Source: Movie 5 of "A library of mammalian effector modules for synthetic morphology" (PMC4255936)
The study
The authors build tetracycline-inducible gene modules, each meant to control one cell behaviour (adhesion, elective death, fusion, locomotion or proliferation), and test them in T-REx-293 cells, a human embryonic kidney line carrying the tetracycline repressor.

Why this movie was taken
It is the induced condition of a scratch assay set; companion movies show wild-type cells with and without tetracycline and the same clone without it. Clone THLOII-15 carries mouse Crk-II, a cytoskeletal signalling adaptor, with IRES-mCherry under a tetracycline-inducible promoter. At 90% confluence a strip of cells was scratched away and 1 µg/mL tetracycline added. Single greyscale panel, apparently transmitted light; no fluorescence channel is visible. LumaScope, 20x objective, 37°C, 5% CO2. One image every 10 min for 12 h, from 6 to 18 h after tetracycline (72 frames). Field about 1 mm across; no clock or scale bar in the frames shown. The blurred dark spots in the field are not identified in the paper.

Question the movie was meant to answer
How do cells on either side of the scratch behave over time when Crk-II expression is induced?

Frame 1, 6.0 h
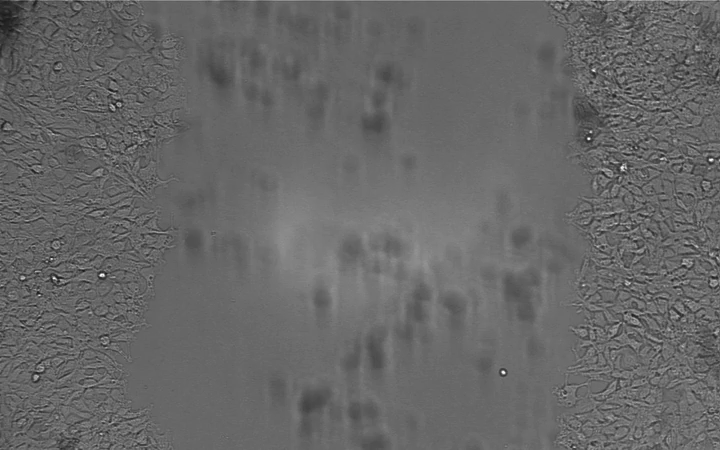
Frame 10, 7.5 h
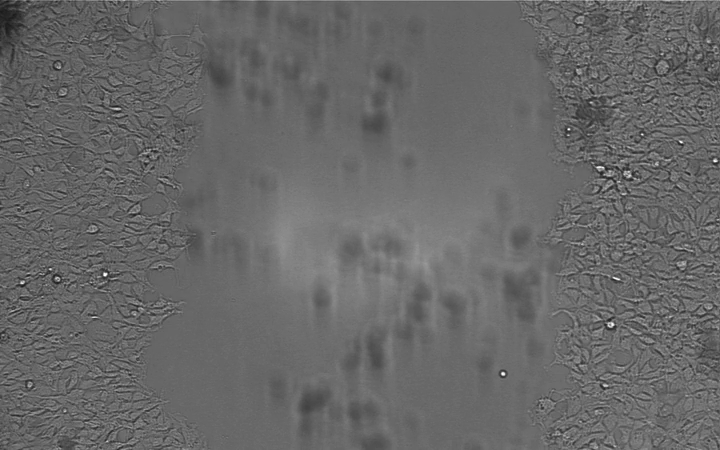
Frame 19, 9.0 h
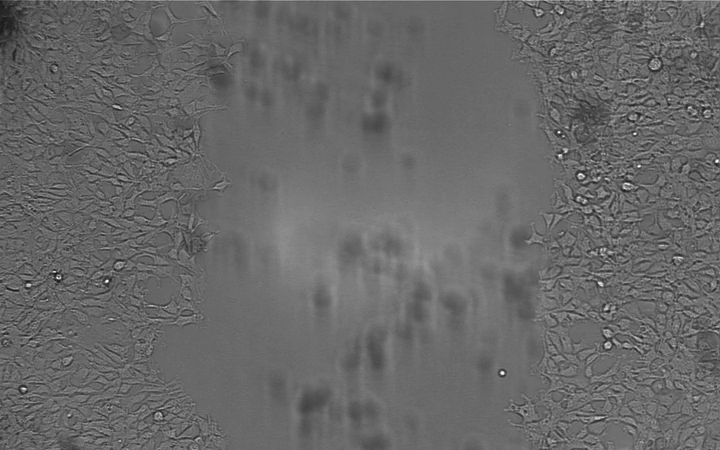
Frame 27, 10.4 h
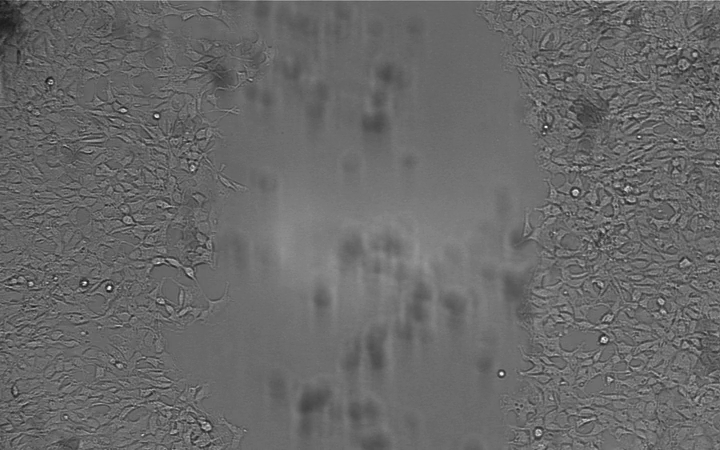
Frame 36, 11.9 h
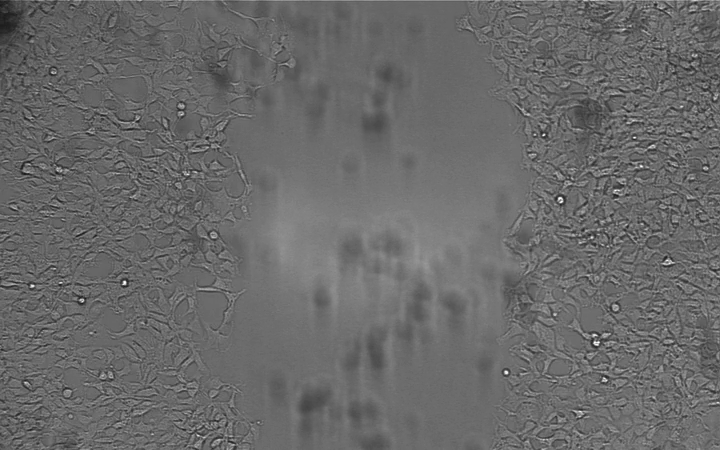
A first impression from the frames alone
Followers start moving hours after the edge, then speed up while closure slows. Seen: the foremost of three small bright bodies in a row in the left sheet barely shifts from 6 to about 10 h, although the margin ahead is already advancing. It creeps about 30 µm by 12 h, pauses until about 14 h, then moves roughly 50 µm between about 15 and 17.2 h (by-eye contact-sheet estimates). The refractile body in the right sheet also moves under about 10 µm before 10.7 h, then goes in steps. Established: in other epithelia, motion and tension spread backward from a free edge as a delayed wave. Inference: mobilisation may travel rearward here in pulses, so the edge slows while the rear is still accelerating. The notes treat the slowing only as an edge property. The bodies could be debris riding on cells, and identity between frames is assumed.

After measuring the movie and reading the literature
Cells behind the scratch edge start hours late
In the left sheet, but not the right, of one movie with the Crk-II gene switched on, cells 0.13 to 0.22 mm behind the scratch edge barely moved toward the gap at first and sped up over hours while the edge slowed, as earlier studies describe for other wounded cell sheets.

A scratch gives edge cells free space; the question is when cells further back join in. The first reader inferred from bright bodies that followers start hours late and accelerate in pulses while the edge slows.

The decisive limit comes first: this is one sheet of two in the only induced Crk-II movie. Deep tissue gained more than 2 µm/h in 8 of 8 strips on the left, 2 of 8 on the right and 2 of 48 in the controls. Tension, Crk-II level and repeats could not be tested.

The bodies move as described but are poor markers: by 10 h the cells around the foremost one had advanced about 29 µm and the body about 3 µm. The pulses are mainly slip.

Image velocimetry, checked against drift and an imposed shift, supports the core claim on the left. Cells starting 130-220 µm deep moved under 1 µm/h at 6-8 h and 7-8 µm/h at 14-16 h, then fell again. The edge slowed after about 14 h, though in two of eight strips it sped up. Edges also slow in most control strips, so slowing is not special to Crk-II.

Is it a wave? Tissue at 130-160 µm starts 1.2-3.7 h after tissue at 100-130 µm, a firm delay; beyond that, no delay is resolved. Sideways wandering in the rear stayed constant while forward drift grew, so a plain build-up of motility is insufficient. Holes opened behind the left edge, but nearly hole-free strips started as early. Against a stretch-driven account, the right sheet stretched similarly without accelerating. Delayed rearward spread of directed movement remains the best reading, at about 55%; rising Crk-II with a depth-dependent response is the main rival.

The source text passages and Fig. 6 report pooled distance, 1.94-fold greater with induction, and more lamellipodia, with no timing by depth.

The behaviour is known. HGF-treated DA3 sheets recruit distant cells layer by layer, with an untreated contrast like this one, through backward waves of acceleration and stretching. Backward waves and a follower-delay model exist for other monolayers. A kidney-cell scratch study is cited for the same but could not be opened. Only the Crk-II, HEK-derived instance is new, and its cause is untested. Repeats with nuclear label and the mCherry reporter would separate spread from expression build-up.

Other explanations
1. Rising Crk-II expression, with a depth-dependent or thresholded response (about 25%). For: same hours, near-synchronous start beyond 130 µm, no reporter channel to exclude it. Against: lateral motility in the rear is flat, front decelerates while rear accelerates, and the right sheet in the same well does not rise.
2. Holes behind the margin release the rear (about 10%). For: hole area 80-140 µm behind the left edge rises 0.5 to 15-16%, against at most 2% in the right sheet and controls outside the permanent dark rim; on the right, holes and rear rise correlate at rho 0.66, p 0.08. Against: on the left rho -0.14, p 0.74, n 8; nearly hole-free strips 2-4 start as early or earlier.
3. Passive spreading down a density gradient or left-right difference in starting density or scratch history (about 8%). Density was not counted, so this is untested; it could explain why the right rear was already moving at 6 h.
4. Artefact (about 2%): drift, fixed pattern, PIV bias, repeated frames tested and not found.
5. Body slip: shown, explains the stop-and-go detail, does not explain the tissue delay.

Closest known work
Nearest: PMC3435317 (opened). DA3 wound assays: with HGF/SF, distant cells 'gradually join the rapid motion by accelerating layer by layer', later moving faster than cells nearer the wound; untreated cells keep a constant front-fast pattern. Same: treated-versus-control contrast, delayed rear, shrinking speed gap. Differs: soluble HGF/Met, tumour line, replicated; here one inducible adaptor, HEK-derived, one sheet, and rear speed did not overtake the front.
PMC4109844 (opened): HGF-driven backward waves of acceleration and stretching, then directionality, in DA3, with an MDCK velocity wave. Same kinematics, different trigger.
PMC5990758 (opened): periodic backward velocity waves and a front-pulls-follower delay model; lamellipodia inhibition damps them.
PMC7235313 (opened): model; states that deep cells start later and motility spreads back as a polarity wave.
PMC3056603 (Matsubayashi 2011, mouse kidney epithelial scratch; could not be opened): known only from its citation in a check as a backward wave of increasing velocity.
Left as new: only the Crk-II/HEK293 instance; none found in checks.

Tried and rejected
Bright bodies as tissue markers: they slip. Pulsed rear motion: surrounding tissue moves rather steadily. Drift, static pattern, PIV bias: not found. Holes as the necessary trigger: no left-sheet correlation, hole-free strips start as early. General rise in random motility: lateral spread flat in the rear. A travelling front through the whole rear with one speed: not resolved beyond 130 µm. Generality to both sides: failed, right sheet 2 of 8 strips. A check failed on a syntax error, rerun as a check.

